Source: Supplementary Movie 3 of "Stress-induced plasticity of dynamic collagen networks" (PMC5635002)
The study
The authors embed breast cancer cells (MDA-MB-231) in reconstituted 3D type-I collagen gels, image the fibres around pairs of cells, and compare this with a computer model of the fibre network and with bulk shear tests. They ask how the matrix responds to forces and to their release.

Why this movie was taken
A microstretching device was built to apply local mechanical deformation to the collagen, similar to that made by a cell pair. The load is held for a set dwell time, here 10 minutes, and then released; a companion movie uses 1 hour. Imaging is confocal reflection: green is light reflected by the collagen fibres, with no fluorescent label. The supplied text does not identify the two large round outlines; they are probably parts of the device, and are much larger than cells. Single panel; the printed clock runs from 0 to 35 min 20 s, about 5 s per frame if evenly spaced. Scale bar 250 µm.

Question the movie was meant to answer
What happens to the collagen fibres, particularly between the two loading points, while a local load is applied, held for 10 minutes and then released?

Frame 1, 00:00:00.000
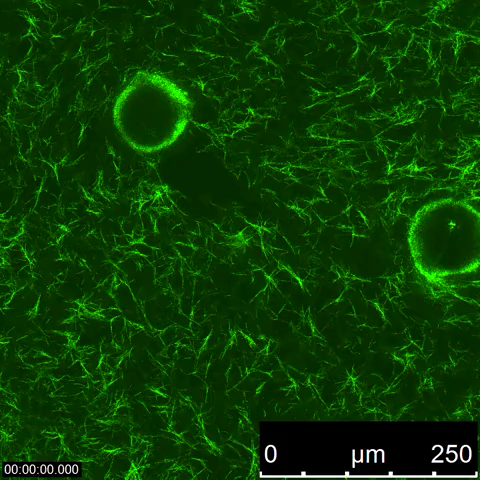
This is a reconstituted type I collagen gel, apparently without cells, so any change should come from the matrix itself. Collagen monomers have assembled into fibrils and bundles that meet at branches and entanglements, held largely by weak, non-covalent contacts. In such networks, small loads mainly bend fibres, while larger ones turn them toward the tension axis and stretch them, stiffening the gel; compressed fibres buckle. If contacts slip or rebind during a hold, part of the new arrangement can outlast the force. The device stands in for a contracting cell pair, and the 10-minute dwell and release test how much deformation is elastic and how much is retained.

The network now looks largely relaxed: short fibres and star-shaped clusters point in many directions, and no continuous aligned band joins the two round outlines, probably the probes, each about 85 µm across and roughly 375 µm apart. It is not uniform, though. Fibres above the line joining the probes already lie partly sideways, and a fibre-poor gap borders the left probe on its inner side, perhaps a tear or displacement from insertion. The bright rims may be compacted collagen or reflection from the probe surface. Fibres running steeply through the focal plane reflect poorly, so dark areas need not be empty.

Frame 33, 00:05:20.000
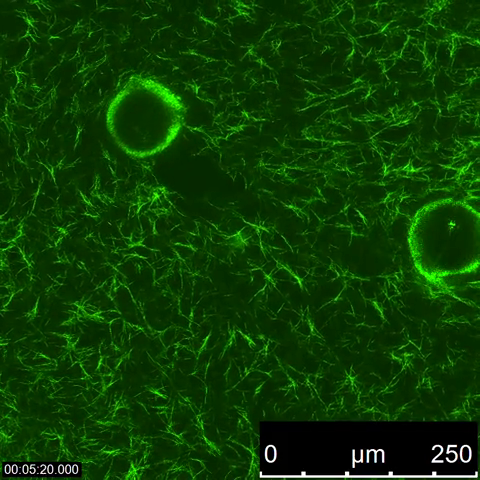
The gel is taking up the start of the load. The unloaded network is still for about three and a half minutes, then the left probe creeps 2–3 µm sideways by 4:10. Between 4:30 and 5:20 it moves another 7 µm or so, about equally away from the right probe and sideways toward the fibre-poor gap, so the collagen is sheared as well as stretched from the outset. The right probe stays put and fibres well below shift by no more than about 2 µm, which rules out stage drift.

Collagen moves with the probe: the strand on its inner side and fibres above the probe-to-probe line follow by about 5 µm, while the cluster below it follows by only 1–3 µm. Load is therefore passing through connected fibres well beyond the probe, mostly on the upper side and probably a little around the gap as well.

The probes separated by only a percent or two, and the fibres kept recognisable shapes and angles, with no new aligned band. Probably the network is mainly translating, with slight bending and rotation and slack being taken up, rather than strongly stretching. Whether any of this is permanent cannot yet be told.

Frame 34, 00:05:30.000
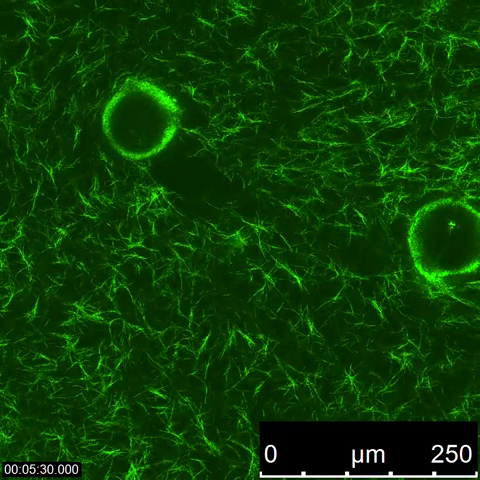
The collagen is still being loaded, with displacement falling off around the moving probe and now clearly unequal on its two sides. In 10 s the left probe moves about 6 µm, away from the stationary right probe and obliquely to the line joining them. The network is therefore sheared as well as stretched, with separation growing only about another percent.

The fibre strand off the probe's inner side moves almost as far as the probe, so it is probably well attached. Fibres farther along that side follow by a few micrometres, carrying pull toward the right probe. The cluster below the probe and fibres across the gap barely move, so the gap probably interrupts force transmission, with most load crossing its upper side. This weakens the earlier suggestion that load passes around both sides.

Matrix on the far side of the moving probe also shifts little, perhaps because compressed fibres buckle locally. No new aligned band has formed, and fibre shapes persist, so clear stretching or bond rupture is not evident.

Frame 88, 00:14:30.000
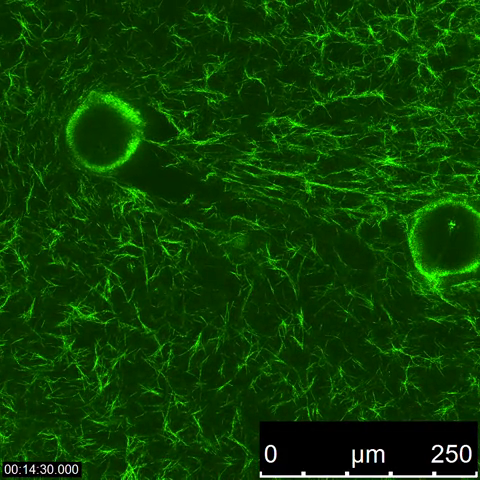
The collagen network has gone from taking up slack to carrying tension along fibres. Between the probes, scattered fibres have turned and straightened into long, nearly parallel strands running from the left probe's inner side toward the right probe's upper edge. The band is clear by about 10:00 and sharpens a little more later; its measured fibre order rises about two and a half-fold from the resting gel. The left probe moves about 45 µm in all, over half within the first three minutes, then advances a few micrometres per 90 s; separation rises about 9%.

Fibres have probably rotated toward the tension axis and drawn together sideways, since the fibre-poor gap narrows as the strands converge. The imaged depth also changes from about 6:30, as a bright node beyond the gap blurs, so some strands may have been revealed rather than turned.

Far below, fibres stay randomly oriented, so reorientation is local, but displacement is not: fibres beyond the gap and below the right probe are drawn outward by about 12 µm. The cluster below the probe follows by 20–30 µm, so the gap isolates that side less than I suggested.

The late advance could reflect weak contacts slipping under load, or continued device motion. Only release can separate elastic alignment from retained alignment.

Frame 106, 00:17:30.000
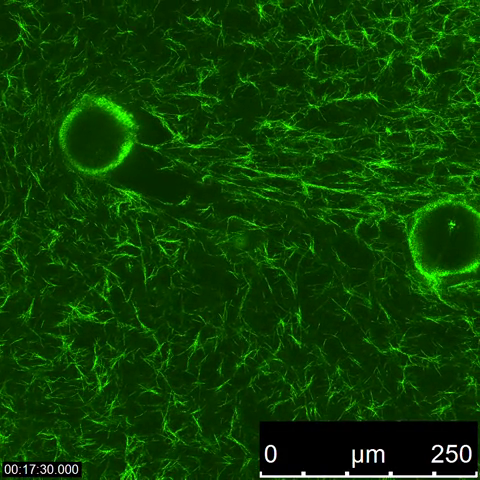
The collagen network is still under load and still slowly extending: no release is visible, and the aligned band between the probes persists. The left probe moves about 9 µm in three minutes, and the separation grows by another 1–2%. Most of this is gradual, but in the last 30 s the probe moves faster and turns slightly toward the fibre-poor side, perhaps an early sign of device adjustment rather than relaxation.

The inner-side strand follows while staying attached, and strands in the band's middle follow by about half as much, so tension still passes along them. Fibres well above the band, even those above the stationary right probe, shift by 7–8 µm, nearly as far as the moving probe, whereas fibres beyond the gap and far below shift by only 1–3 µm. The upper network is thus dragged as a connected sheet, so remodelling is local but displacement is long-range.

Because the probe itself moves, this extension cannot be credited to collagen alone; slipping of weak contacts remains probable but unproven.

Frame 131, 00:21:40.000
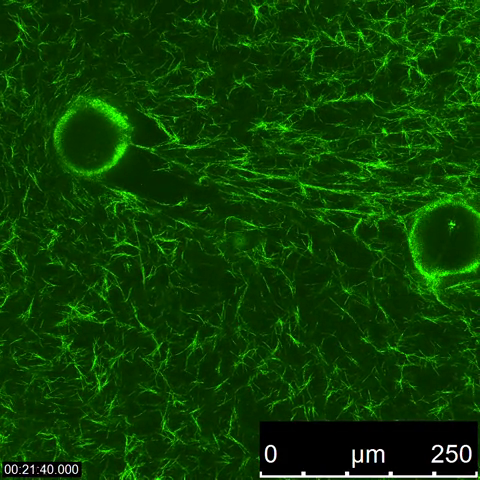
The collagen remains under tension and yields in small steps rather than smoothly. The left probe moves about 6–7 µm outward and toward the fibre-poor gap, raising the separation by 1–1.5%, while the right probe stays put. About a third of this comes by 19:30, the network is then nearly still for a minute, and the probe moves another 2–3 µm after 21:00. The faster step at 17:30 was not followed by release.

The strand on the probe's inner side follows without detaching, and fibres well above the band shift by about 5 µm, while fibres beyond the gap shift by 2–3 µm. The band itself keeps its course and its degree of order, so most fibre reorientation seems to have happened earlier. The fibres far below remain randomly oriented.

A renewed step after a pause fits device motion better than stress relaxation, which should slow steadily, though a contact slipping suddenly could look the same. More than 16 minutes have passed since loading began, so the 10-minute dwell was probably counted from a later point.

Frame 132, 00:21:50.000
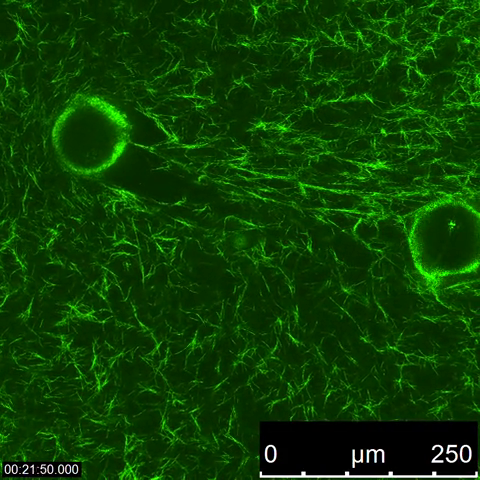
The collagen is being pulled a little further outward rather than released. In 10 s the left probe shifts roughly 2–3 µm, almost directly away from the stationary right probe, raising the separation by about 0.5%. That is around ten times the average drift of the previous four minutes and continues the step begun after 21:00, so it is probably driven by the device: a settling network should slow, not speed up.

The strand on the probe's inner side stays attached and follows by about 1.6 µm, as does the cluster across the fibre-poor gap. Most of the rest of the field, including fibres above and below the right probe, follows by only about 1 µm, and brightness changes slightly even far below, so a small change of depth may accompany the tug. The connected network thus follows within seconds, keeping its fibre shapes and contacts recognisable. The aligned band persists without obvious new alignment or rupture, so retention still cannot be judged.

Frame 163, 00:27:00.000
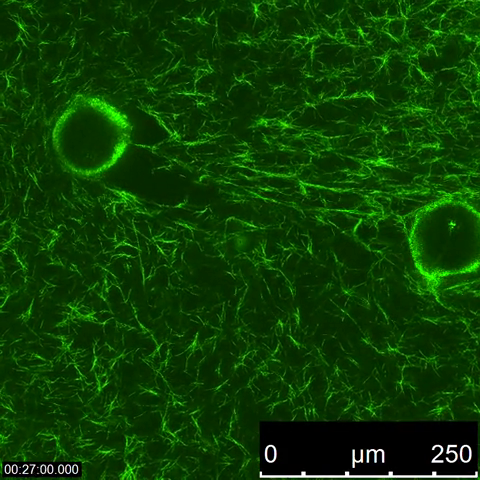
The collagen first gives way a little more, then begins to recoil: the pull is easing for the first time. The left probe drifts about 5 µm farther outward by 24:20, pauses, then moves back toward the stationary right probe, mostly after 26:10, ending near its 21:50 position. The inner-side strand stays attached and reverses with it, so at least part of the recent stretch is elastically stored. This is probably the start of unloading; if so, the 10-minute dwell was counted from about 17:00, when the large displacements were over.

Although the probe is back in nearly the same place, the network is not quite as it was at 21:50. Fibres above the band lie about 3 µm farther from the fibre-poor gap, while those beyond the gap have moved about 2 µm the other way and 2 µm inward. The network is probably spreading sideways again as tension, which had drawn it together, eases; a small depth change could contribute, since some lower strands of the band have dimmed. The band still spans the probes and distant fibres stay random. The recoil is tiny beside the total displacement, so retained alignment remains untested.

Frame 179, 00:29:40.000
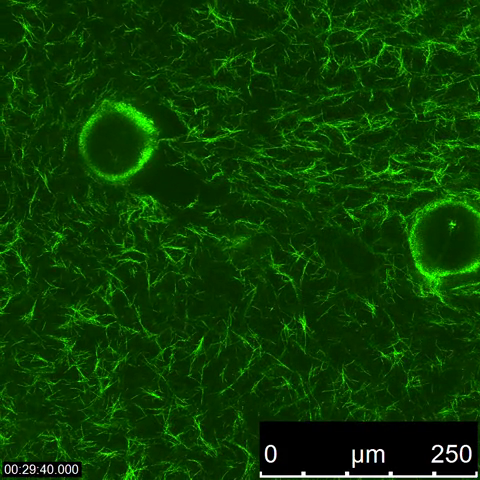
The collagen is now unloading, which confirms that the small reversal before 27:00 was the start of release. The left probe moves about 31 µm toward the stationary right probe, mostly by 28:50, then nearly stops. Separation falls from roughly 431 to 400 µm, just over half of the gain since the start. Fibre order in the band falls with it, by about half of the gain, so much of the alignment depended on tension.

Slack is returning to the fibres. The attached inner-side strand becomes shorter and wavier as the probe outruns the junction it pulls on, and the cluster below the probe changes from stretched to bunched and curled, as expected when tensed fibres bend or buckle. The long straight strands running to the right probe give way to shorter, more wavy segments, though changed fibre patterns elsewhere suggest a change of depth contributes.

Many fibres between the probes still lie sideways and the gap persists, so some alignment outlasts the recoil so far. Rearranged contacts could hold it, but the probe has not returned to its starting position, so residual tension may too.

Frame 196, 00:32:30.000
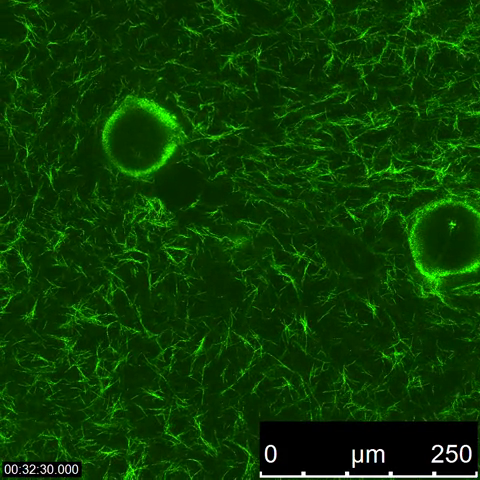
The collagen network holds its displacement while the probe comes back. The left probe returns about 27 µm in two abrupt steps, about 16 µm by 29:50 and 10 µm by 31:10, with rests between and after, so unloading is device-driven. Fibres above the band follow by only 4–6 µm and still lie 30 µm or so from their starting places, recognisably the same fibres; those beyond the gap remain about 10 µm outward. Elastic tension through the probe should have drawn them back, so something still holds the network, perhaps slipped and re-formed contacts or adhesion to the device.

Probe separation is back to about 375 µm, close to the original, but the probe keeps about 30 µm of its sideways displacement, so shear is far from removed. The inner-side strand shifts only about a third as far as the probe, so its attached end is crowded against the rim. The cluster below stays curled, and the fibre-poor gap shortens as the probe advances. Fibres near the probe are therefore slack or buckled.

Short sideways fibres persist up to the stationary right probe, but only about a quarter of the gain in fibre order remains. Held shear and the sideways bias present before loading could both explain it, so plastic retention is possible rather than shown.

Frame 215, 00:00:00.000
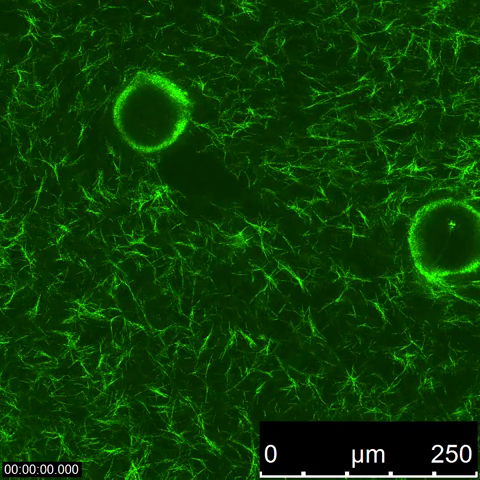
The collagen has not abruptly recovered at the clock reset: after a blank frame the movie returns to its starting state for comparison, and the last observed state is 35:20. The abrupt recovery came earlier. The left probe moves about 14 µm sideways and inward at 32:40 and 3 µm more by 33:00, while the upper network hardly follows. Then, within 10 s at 33:10 and with both probes still, fibres throughout the field jump inward: about 12–17 µm above and between the probes, 4–11 µm beyond the gap and far below. Because the same fibres can be recognised before and after, this is largely a real recoil of a network that had been held. The picture also sharpens, so it moves in depth or is refocused at the same time, and the trigger is not visible.

The probe makes a final adjustment between 33:50 and 34:20, ending roughly 14 µm from its starting place and about 10 µm closer to the right probe. Slack near it therefore partly reflects over-return.

Most of the network regains its arrangement. Fibres far below lie 2–4 µm from their starting places, and the upper sheet, the node beyond the gap and the cluster beneath the probe 5–9 µm, mostly in the direction of the probe's own offset. Long straight strands are gone and fibre order is almost back to its initial level. Recovery is thus largely elastic, though delayed; any local plasticity is small and confounded by the probe offset.

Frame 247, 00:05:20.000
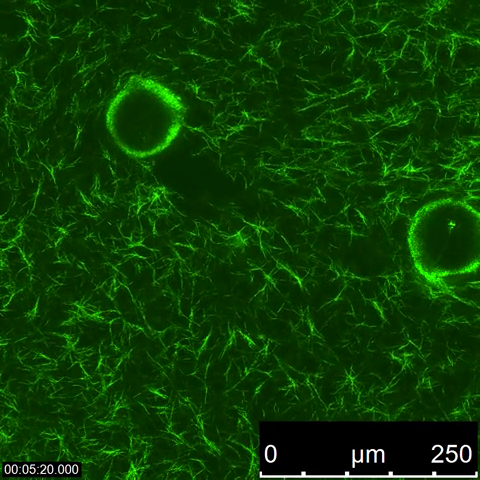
The movie has gone back to its start: the clock and fibre pattern match the first onset of loading, so this is a replay rather than a second pull on conditioned collagen. It therefore cannot tell us whether the gel "remembers" the earlier load.

The network again rests near equilibrium until about 3:30. The first sign of load is sideways: by 4:10 the left probe has moved 2–3 µm toward the fibre-poor gap, and the strand on its inner side moves with it, with no gain in separation. From 4:30 the pull gains an outward part. By 5:20 the probe has moved 9–10 µm in all, roughly 5 µm outward and 7–8 µm sideways, so the collagen is sheared before it is stretched, while separation grows only 1–2%.

Fibres well above the line, reaching almost above the stationary right probe, shift about 5 µm, and the cluster under the moving probe follows by less. Fibres around the bright node beyond the gap shift by only 1–2 µm. Load thus spreads unevenly from the first step, probably through the better-connected upper network, before any new aligned band forms.

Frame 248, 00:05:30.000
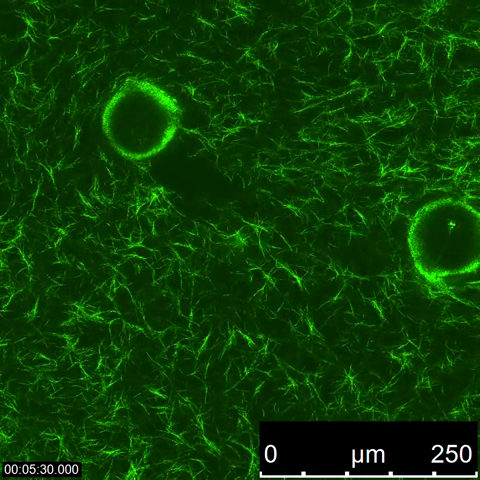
The collagen is being pulled at the same moment seen in the first showing, so this agreement comes from replay and not from a second test. The left probe moves about 5–6 µm in 10 s, split roughly equally between extension and shear toward the fibre-poor gap, while the right probe stays still.

The inner-side strand, its junction and the bright fibre knot beyond it all move nearly as far as the probe. Fibres above and farther along lag progressively, by about 2–4 µm. The connected upper network is therefore mostly carried along near the probe, and strain is spread over the long path to the fixed probe, probably as slight fibre bending and rotation.

Across the gap the displacement drops steeply: the cluster below the probe shifts only 1–2 µm and the bright node hardly at all. Few fibres appear to bridge there in this plane, so load transfer is weak at this small displacement. No aligned band or detachment is visible yet.

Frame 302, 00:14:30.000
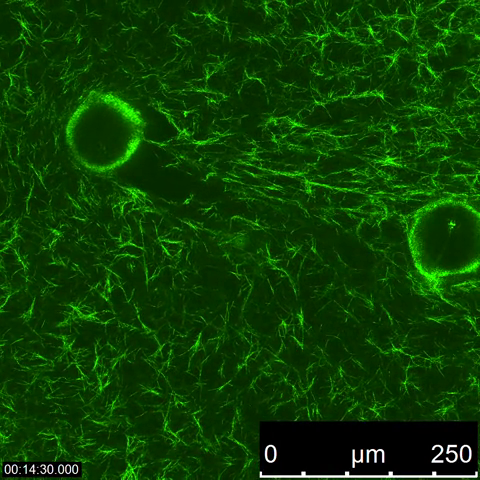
This is the replay of the main pull, so it adds detail but is not an independent repeat. The collagen becomes tension-bearing as the left probe moves about 45 µm, slowing from roughly 17 µm in the first 90 s to about 4 µm in the last. Resolved against the starting probe-to-probe line, that is roughly 34 µm of extension and 30 µm of shear.

The shear explains the band's course: its straightened strands lie at a shallower angle than the line joining the probes, as expected if fibres turn toward the direction of greatest stretch. Their earlier sideways bias probably helped.

A second fibre-poor pocket opens between the probe's upper inner rim and the lagging matrix. The attached strand spans the opening and straightens, so contact is partly lost there and visible load transfer becomes concentrated.

The two sides of the gap respond differently. Fibres above the band are carried about 34 µm, outward and sideways, whereas those beyond the gap move about 13 µm, almost purely outward, so they share the stretch but little of the shear. The bright node there blurs into a disc without following its neighbours, so it probably lies at another depth and the imaged plane has shifted, which may exaggerate or hide some of the realignment.

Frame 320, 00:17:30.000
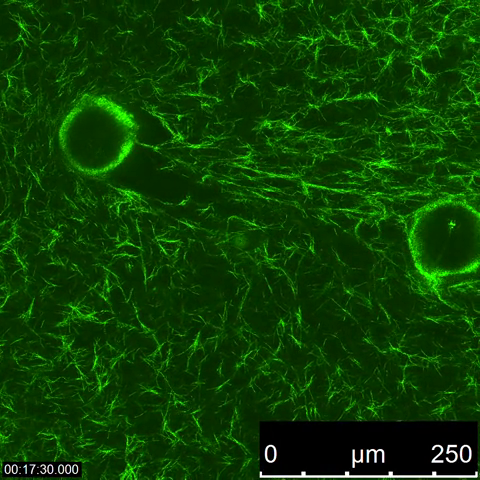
This is the replay of the same interval, so its agreement with the first showing is not independent evidence. The collagen network, already aligned, is drawn out further with little new reorientation. The left probe moves about 9 µm, divided about equally between extension and shear toward the fibre-poor gap, and over a third of this comes in the last 30 s. Such an abrupt step after slowing is probably device-driven, and may be the last large loading adjustment before the 10-minute dwell.

The inner-side strand holds, and its junction follows by most of the probe's motion. Fibres in the upper sheet, even above the stationary right probe, shift 7–8 µm, outward and sideways. Fibres beyond the gap shift only about 3 µm, purely outward, and those far below 1–3 µm. The upper network therefore moves largely as a unit, so part of the deformation is probably shear between it and the less mobile collagen below and around the fixed probe.

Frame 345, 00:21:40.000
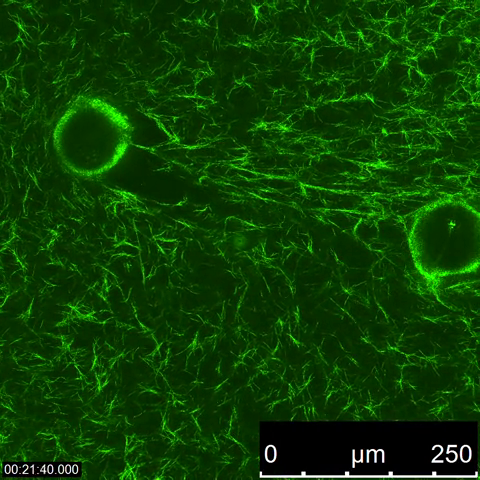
Because this is a replay, it confirms nothing new, but it shows the step-like yielding of the aligned collagen in more detail. The left probe moves about 6–7 µm, roughly 5 µm outward and 4 µm toward the fibre-poor gap. After a small early shift the network is nearly still through the middle, then the probe and the inner-side junction move together by 2–3 µm in the last 40 s. A step after a rest makes device motion more likely than gel relaxation, though a slipping contact is possible.

The junction and fibres high above the band shift about 5 µm, the mid-band strands 3–4 µm, and fibres beyond the gap 2–3 µm, almost purely outward, while the right probe stays put. Much of the small added strain is therefore probably shear or fibre bending at the borders of this moving upper sheet. The strands neither detach nor visibly realign, so during this part of the dwell the existing tension path is held.

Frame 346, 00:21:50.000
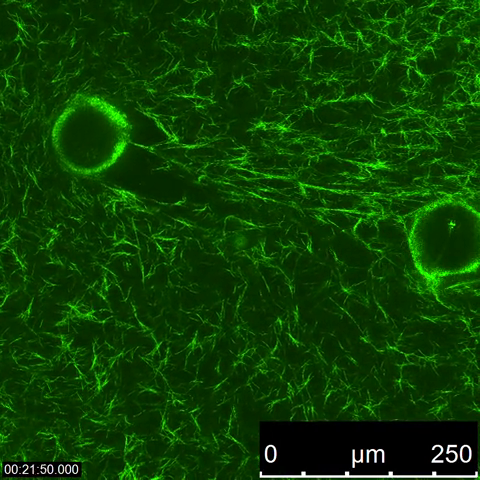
This is the replay of the same 10 s, so it adds no independent evidence. The aligned collagen takes one more small outward tug and shows no release. The left probe moves 2–3 µm, raising the separation by about 0.5%. The motion is mainly along the line joining the probes, with about 1 µm away from the fibre-poor gap instead of the shear toward it seen in previous steps. That change of direction, with a pace well above the mean drift, favours device adjustment over gel creep, though one probe-edge contact slipping could contribute.

The inner-side strand stays attached, and its junction and the cluster across the gap follow by about 1.6 µm, over half of the probe's motion. Fibres elsewhere, even near the stationary right probe and far below, follow by about 1 µm. The added strain is therefore partly taken up close to the probe, by slight straightening of that strand and bending of its neighbours, and the rest is spread thinly through the network. The band keeps its course, so retention remains untested.

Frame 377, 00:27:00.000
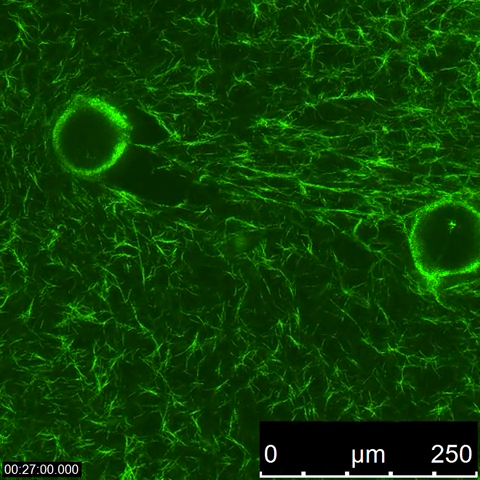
This is the replay of the same interval, so it adds detail but no independent test. The collagen is drawn out a last few micrometres, held, then allowed to recoil. The left probe moves about 5 µm outward by 24:20, and neither it nor the fibres move by more than about 1 µm until 26:10. With the probe still, the aligned band shows no visible creep, which favours a device-driven origin for the earlier drift; tension could still relax through contacts too small to resolve.

By 27:00 the probe has returned about 4 µm, and the inner-side junction has followed about as far, so their strand has barely slackened. Tensed fibres beyond the junction probably draw it back. Fibres above the band return by a similar distance but move mainly sideways, away from the fibre-poor gap, while those beyond the gap move inward and slightly the opposite way. The probe itself hardly moves sideways, so the network is probably re-expanding across the pull as its lateral contraction relaxes, which is stronger evidence of stored elastic strain than the strand alone. However, strands beside the gap dim, so a small depth change probably contributes. The band persists.

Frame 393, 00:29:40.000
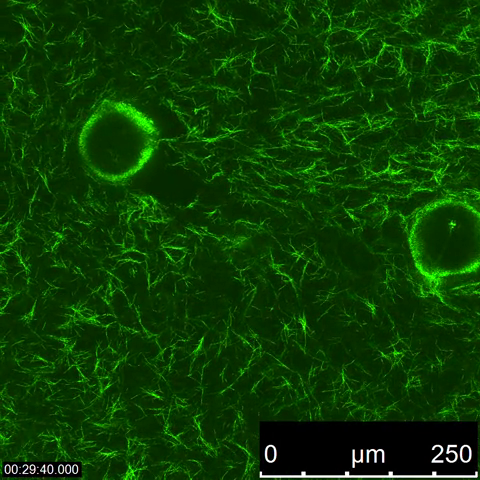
This is the replay of the same unloading, so it adds detail but no independent test. The collagen gives back stored tension as the left probe returns about 31 µm by 28:50, in uneven steps. Both then rest until 29:40 with only about 1 µm of further movement, so recoil keeps pace with the device.

The inner-side junction follows by about 23 µm while its strand to the probe kinks and slackens. A slack strand can barely push, and an open pocket still separates most of the upper rim from this matrix, so tensed fibres beyond probably pull the junction back. This is better evidence for elastic recoil than at 27:00. Fibres high above the band return by just under 20 µm. The cluster below follows by roughly 24 µm and curls, as expected of buckling.

The return runs almost along the probe-to-probe line, leaving most of the imposed shear. Surviving sideways order may therefore reflect held shear as much as slipped contacts. Fibre patterns change even far below by 27:30, so a change of depth probably explains part of the lost long strands.

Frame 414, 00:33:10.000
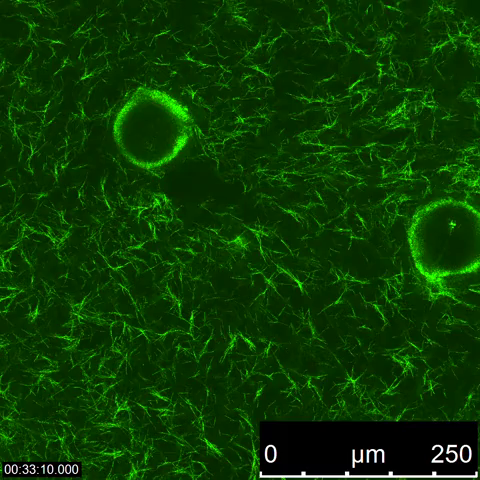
This replay shows the probe being released in both directions while the collagen lags, then recoils at once. The left probe returns about 43 µm in steps, with rests between. The first step runs mainly along the probe-to-probe line, while the later ones also swing it away from the fibre-poor gap. Overall it moves about 32 µm inward and 29 µm sideways, leaving the separation near 366 µm, just below its starting value.

The pocket beside the upper inner rim narrows and nearly closes by 32:40 as the probe catches up with lagging matrix. The inner-side strand and the curled cluster move much less than the probe, so nearby fibres are probably slack or buckled. Until 33:00 the upper sheet also stays 27–30 µm from its starting place, although only about a third of the probe's shear remains. Fibre order nevertheless falls gradually with the unloading, so most alignment is lost while displacement is still held.

At 33:10, with both probes still, the same recognisable fibres jump inward by 12–17 µm above and between the probes and by less elsewhere. This is delayed elastic recoil, perhaps as a stuck contact let go. The node beyond the gap sharpens at the same moment, so the network also moved in depth or was refocused, and the trigger cannot be told.

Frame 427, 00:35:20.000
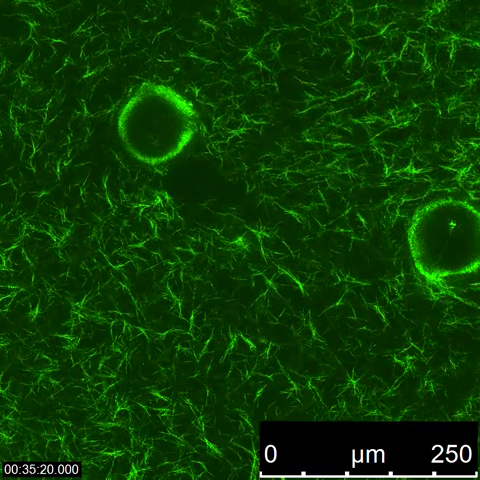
The collagen settles close to its starting arrangement as the probe makes one last small move, then sits still to the end of the recording; this is replayed footage, so it is not an independent test. Between about 33:50 and 34:20 the left probe moves roughly 7 µm, mostly sideways away from the fibre-poor gap and about 3 µm closer to the right probe.

The inner-side strand stays attached, and the strand and the cluster below the probe follow by about 4 µm. Fibres high above the band shift back by 4–5 µm from 33:10 and regain their original pattern almost completely, even above the right probe, partly because the sheet returns to the imaged plane. Fibres beyond the gap and far below move by less than about 2 µm, so the gap still limits what passes to that side.

In the final minute neither probe nor fibres visibly creep. Sideways fibres remain between the probes, but fibre order is only slightly above its level before loading, so little of the imposed alignment is kept. The remaining 5–9 µm offset of the upper sheet and the cluster runs mostly the same way as the probe's own offset. The probe has over-returned, leaving the separation about 10 µm below its start, so the collagen is not observed force-free and small local plasticity cannot be excluded.

